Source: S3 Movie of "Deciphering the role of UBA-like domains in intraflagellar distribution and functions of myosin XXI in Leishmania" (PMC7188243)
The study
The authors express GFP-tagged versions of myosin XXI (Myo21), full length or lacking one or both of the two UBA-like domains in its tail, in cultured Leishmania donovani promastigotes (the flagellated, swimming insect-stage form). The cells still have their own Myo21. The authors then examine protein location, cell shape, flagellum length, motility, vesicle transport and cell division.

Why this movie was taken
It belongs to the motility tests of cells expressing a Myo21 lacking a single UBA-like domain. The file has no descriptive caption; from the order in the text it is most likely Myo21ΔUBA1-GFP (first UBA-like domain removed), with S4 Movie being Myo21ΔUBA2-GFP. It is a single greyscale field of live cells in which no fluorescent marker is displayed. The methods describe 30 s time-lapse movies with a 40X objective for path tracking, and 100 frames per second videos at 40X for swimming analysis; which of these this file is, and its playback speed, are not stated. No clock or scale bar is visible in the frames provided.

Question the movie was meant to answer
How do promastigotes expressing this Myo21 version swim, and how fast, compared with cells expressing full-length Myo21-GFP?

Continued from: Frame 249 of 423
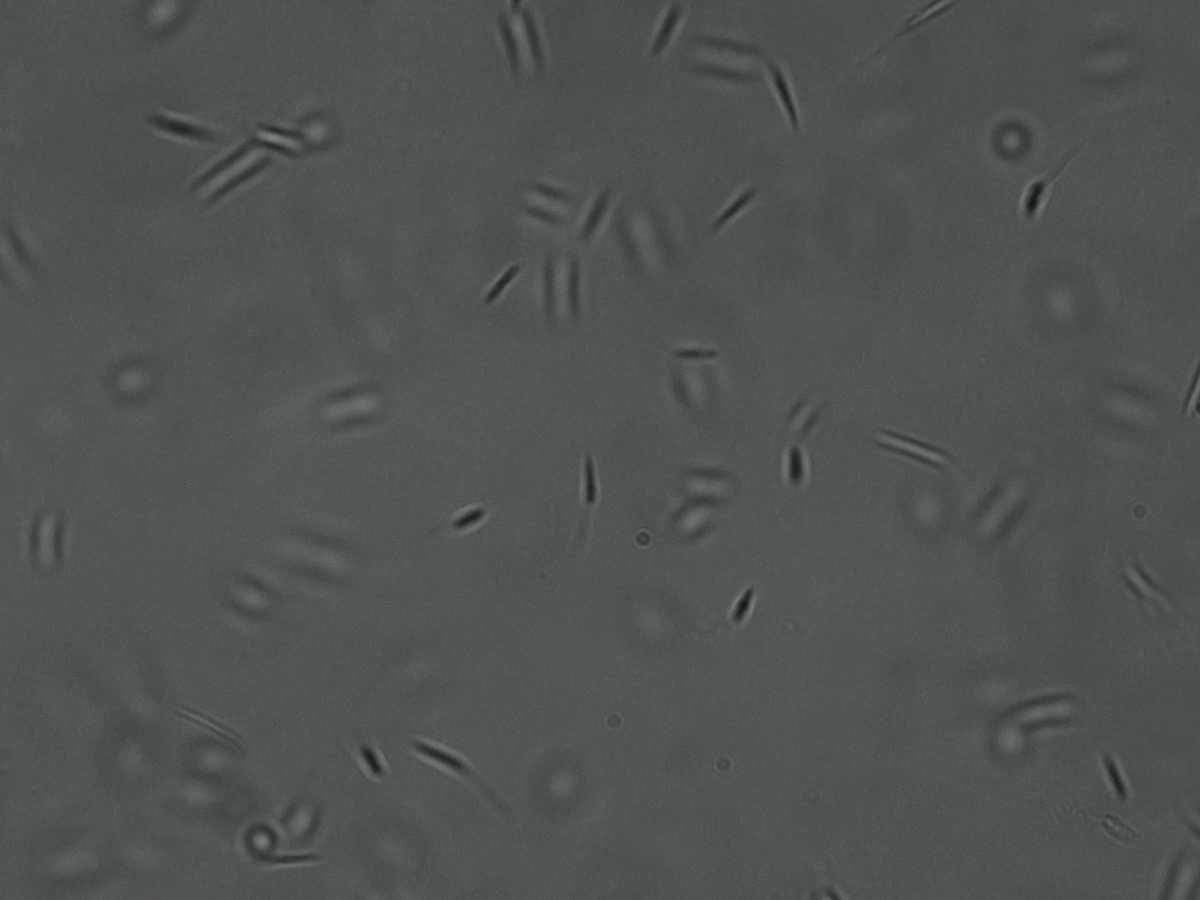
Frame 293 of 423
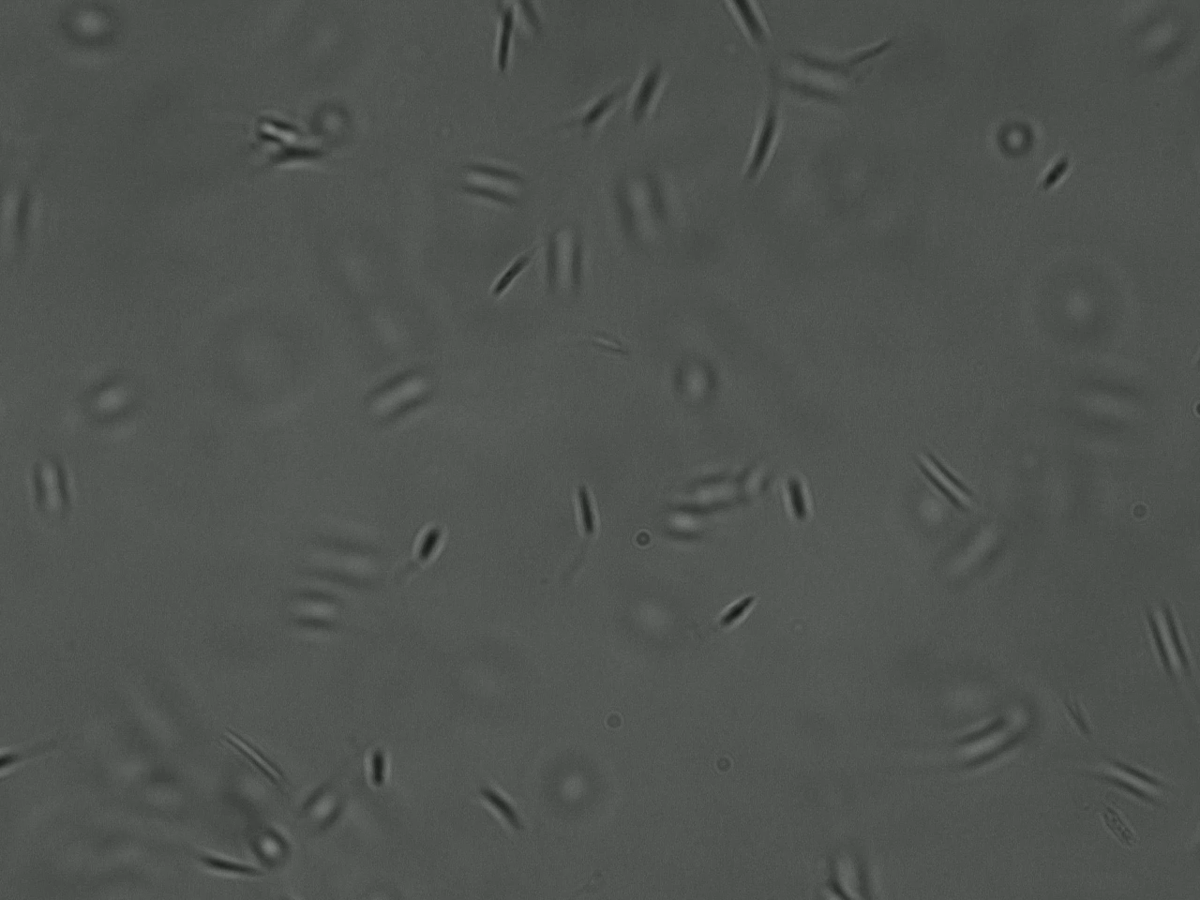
The promastigotes keep converting individual flagellar beats into separate paths. Above centre, two slender cells pass in opposite directions, one gaining about two body lengths in steady steps, so thrust is sustained and not due to flow. Near the upper right, the cell with the long flagellum advances along its line. At the left edge, another enters flagellum-first. Both favour tip-to-base pulling, though no wave is resolved.

Left of centre, a stubby flagellated cell swings smoothly from nearly level to steep while travelling about one foreshortened length. Gradual steering like this fits a sustained asymmetric beat. The short lower-left cell instead tips toward level, then swings back to vertical around one spot, again suggesting tethering or a weak beat.

At the upper left, separate cells converge into a tight cluster. This is approach, not division; whether they adhere or merely overlap is unclear. Swimming remains mixed but undiminished with the truncated Myo21.

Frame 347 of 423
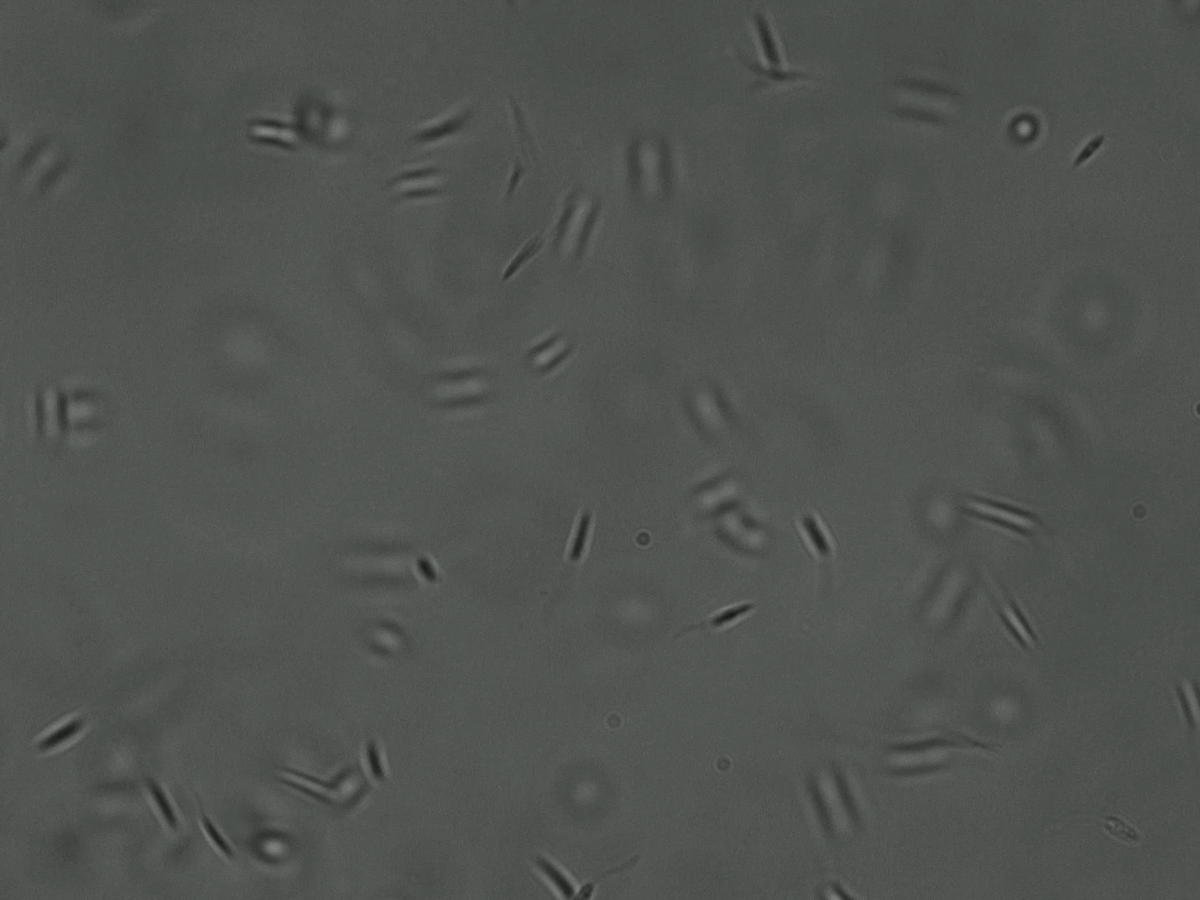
A promastigote pulls itself out of the upper-left cluster in steady steps, ending about two body lengths away, so at least that cell was not firmly stuck. The remaining profiles stay close and could still be overlapping or attached.

Swimming elsewhere remains sustained and self-directed. On the right, a slender cell climbs about two lengths behind its flagellum. Near the top, one cell ascends while another travels sideways into its path, forming a V by encounter, not division. These headings again favour tip-to-base pulling over flow.

Above centre, a thin profile shortens to a compact spot and lengthens at the opposite slope, with only modest travel. Its long axis probably turned through depth, perhaps by asymmetric beating.

The lower-right cell stays put, yet its flagellum changes from a bent, curled shape partway through to a long, almost straight one. This is best read as an active axoneme working without moving the body. Attachment of the body to the glass could explain its poor progress without axonemal paralysis or a truncated-Myo21 defect.

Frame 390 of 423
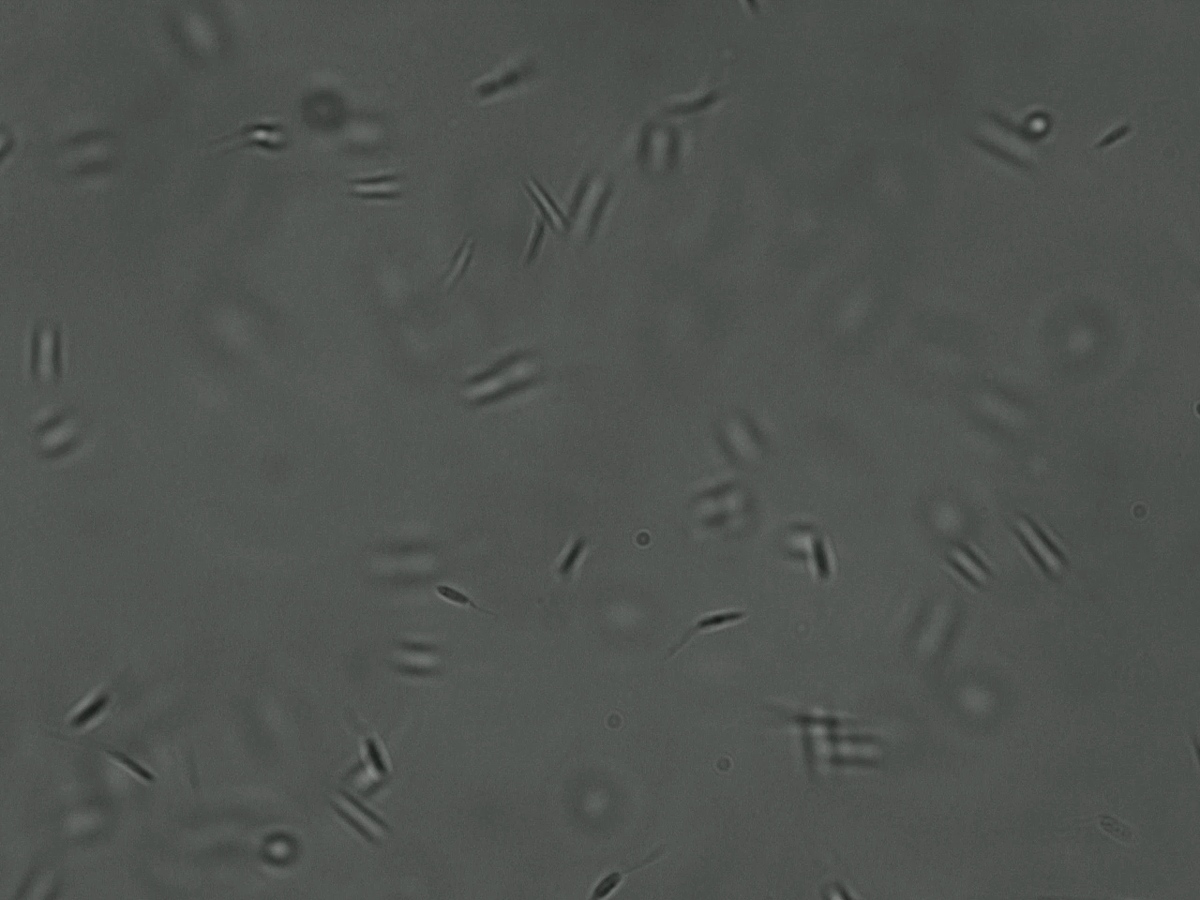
The promastigotes keep pulling themselves along separate paths, and one shows that some of this swimming runs through depth. Above centre, a slender cell fades almost from view, then reappears as paired outlines about a body length or more farther along, most likely having crossed the focal plane. This again supports reading doublets as defocused single cells.

Right of centre, two cells pass in opposite directions, each toward the flagellum it had shown, which favours tip-to-base pulling over flow. The V at the top separates as one cell leaves the field and the other swims away, confirming an encounter. New overlaps above centre and at the lower right also form by approach, not division.

Left of centre, a stubby cell levels out and reveals its flagellum, so its shortness was tilt. A nearby cell rocks oblique and partly back with little travel, fitting one-sided beating. The lower-right cell stays put, still consistent with attachment. Swimming with the truncated Myo21 remains mixed but undiminished.

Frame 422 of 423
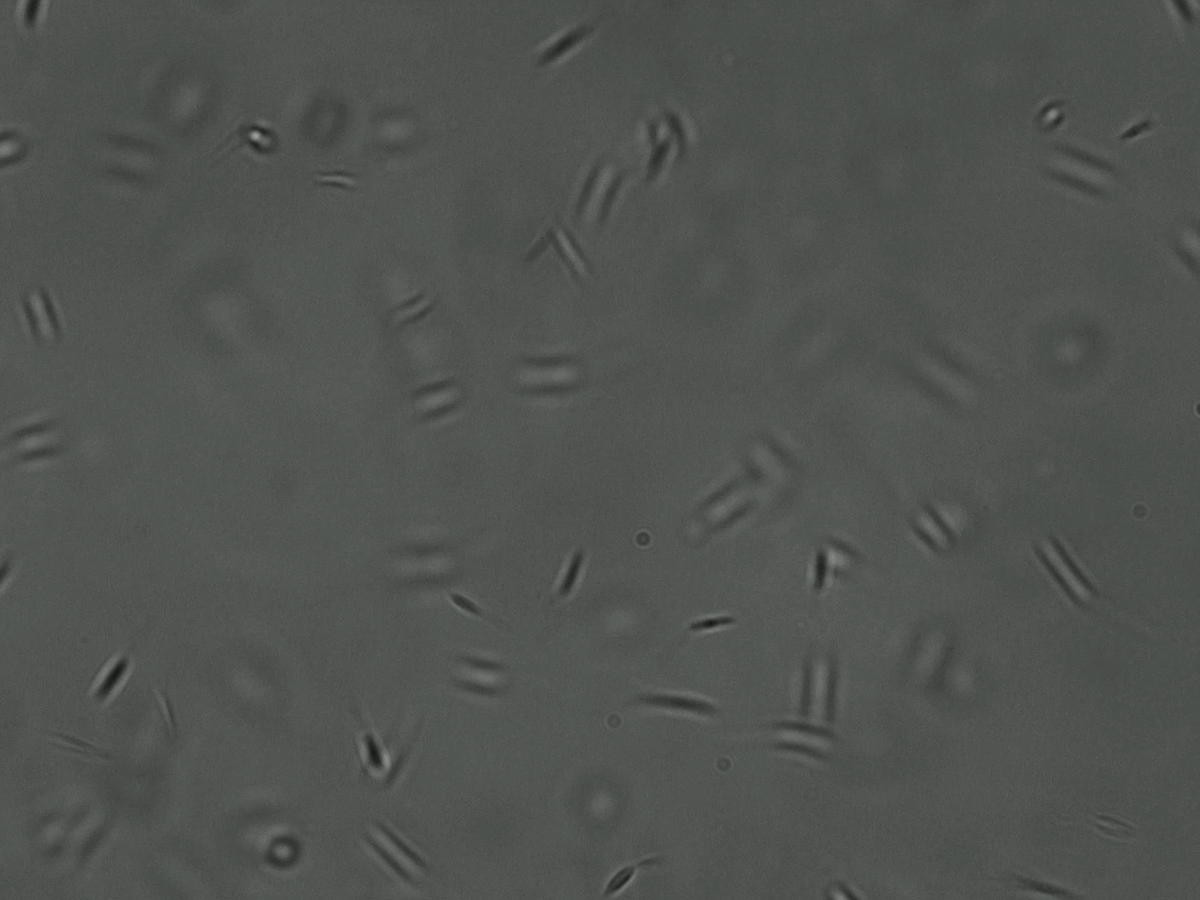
The promastigotes are still pulling themselves along independent courses as the movie ends. The lower-right overlap starts to break up through small, sustained gains. The slender cell slides out nearly two body lengths with its flagellum ahead, while another climbs about a body length at a right angle and a third still overlaps its trailing end, confirming an encounter rather than division. Above centre, a stubby cell likewise leaves a longer one it had overlapped. At the right, two cells move in opposite directions, each toward a faint flagellum, again favouring tip-to-base pulling over flow.

Steering persists too: left of centre, a slender cell turns from steep to shallow while travelling about a body length. The long-flagellated cell near the centre and the lower-right cell hardly move, fitting weak beating or attachment.

Cells most likely expressing Myo21ΔUBA1-GFP therefore swim and turn to the end without obvious decline. Whether they are slower than full-length controls needs calibrated tracks from both populations; this movie alone cannot show it.

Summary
A Leishmania promastigote swims by bending one flagellum. In earlier work, symmetric tip-to-base waves pull the body forward, while an asymmetric base-to-tip beat rotates it (PMC7595685). Myosin XXI does not power this beat, but depleting it left flagella short and immotile (PMC7581878). No clock is given, so times are frame numbers; the file repeats about 52 distinct images.

Cells swam flagellum-first by frame 11 and were still doing so at frame 422. Some covered about two to three apparent body lengths between sampled frames (54, 88, 173, 195), and others curved, pivoted or tipped end-on (54, 120, 217). Cells moving in opposite directions (88, 195, 390) and others that stay put argue against shared flow. The smallest fixed spots recur in the same places in the study's other movies, so they are marks in the optics and say nothing about flow. Two cells, at lower left and lower right, hardly travelled throughout. Close pairs formed and separated by swimming (88–108, 217–249), and I saw no division. Median movement per distinct image did not fall: roughly 0.2 to 0.3 apparent body lengths in each third of the movie.

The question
The movie answers this partly. Cells most likely expressing Myo21ΔUBA1-GFP swim actively, usually flagellum-first, on straight or curved paths, with turning and a few near-stationary cells (54, 88, 120, 195, 422). Flagellum-first travel fits tip-to-base beating. Bends are visible along one flagellum (228–249), but not which way they travel.

How fast they swim is not answered. There is no scale or known image interval, held images separate shared jumps (12–13, 33), and travel in depth shortens the projected tracks. Jumps of nearly half a body length rule out 10 ms between the displayed images. Two companion movies in the same format show similar movement per image, but which cells they show and their true intervals are unconfirmed, and per-cell expression is unknown. The movie therefore rules out complete loss of propulsion, but neither a partial slowing nor normal speed.

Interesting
1. The lower-left and lower-right cells stay near one spot from frame 1 to 422 while their bodies rock; the lower-right flagellum is bent differently from image to image (66, 228–249, 325). That cell probably beats without advancing, perhaps because its body sticks to the glass. Known surface-bound Leishmania instead attach by a shortened flagellum (PMC10195081). Staying put is clear; attachment is moderately likely. Gentle flow, non-stick glass and imaging focused on the surface would test it.

2. Cells swing through depth, becoming round profiles and then lengthening at new headings (120–142, 217, 347). Three-dimensional steering may be routine, through asymmetric beating, though passive tumbling could contribute. The tilting is fairly certain, its cause is not. Holographic tracking with high-speed flagellar imaging, compared with immobilised cells, would separate these.

3. A visibly long flagellum does not guarantee progress (108, 422). Beat pattern or attachment may limit travel more than length, but this rests on few cells and tilt hides length. Measuring flagellum length, waveform, GFP level and three-dimensional speed in the same cells, with full-length controls, would test it.

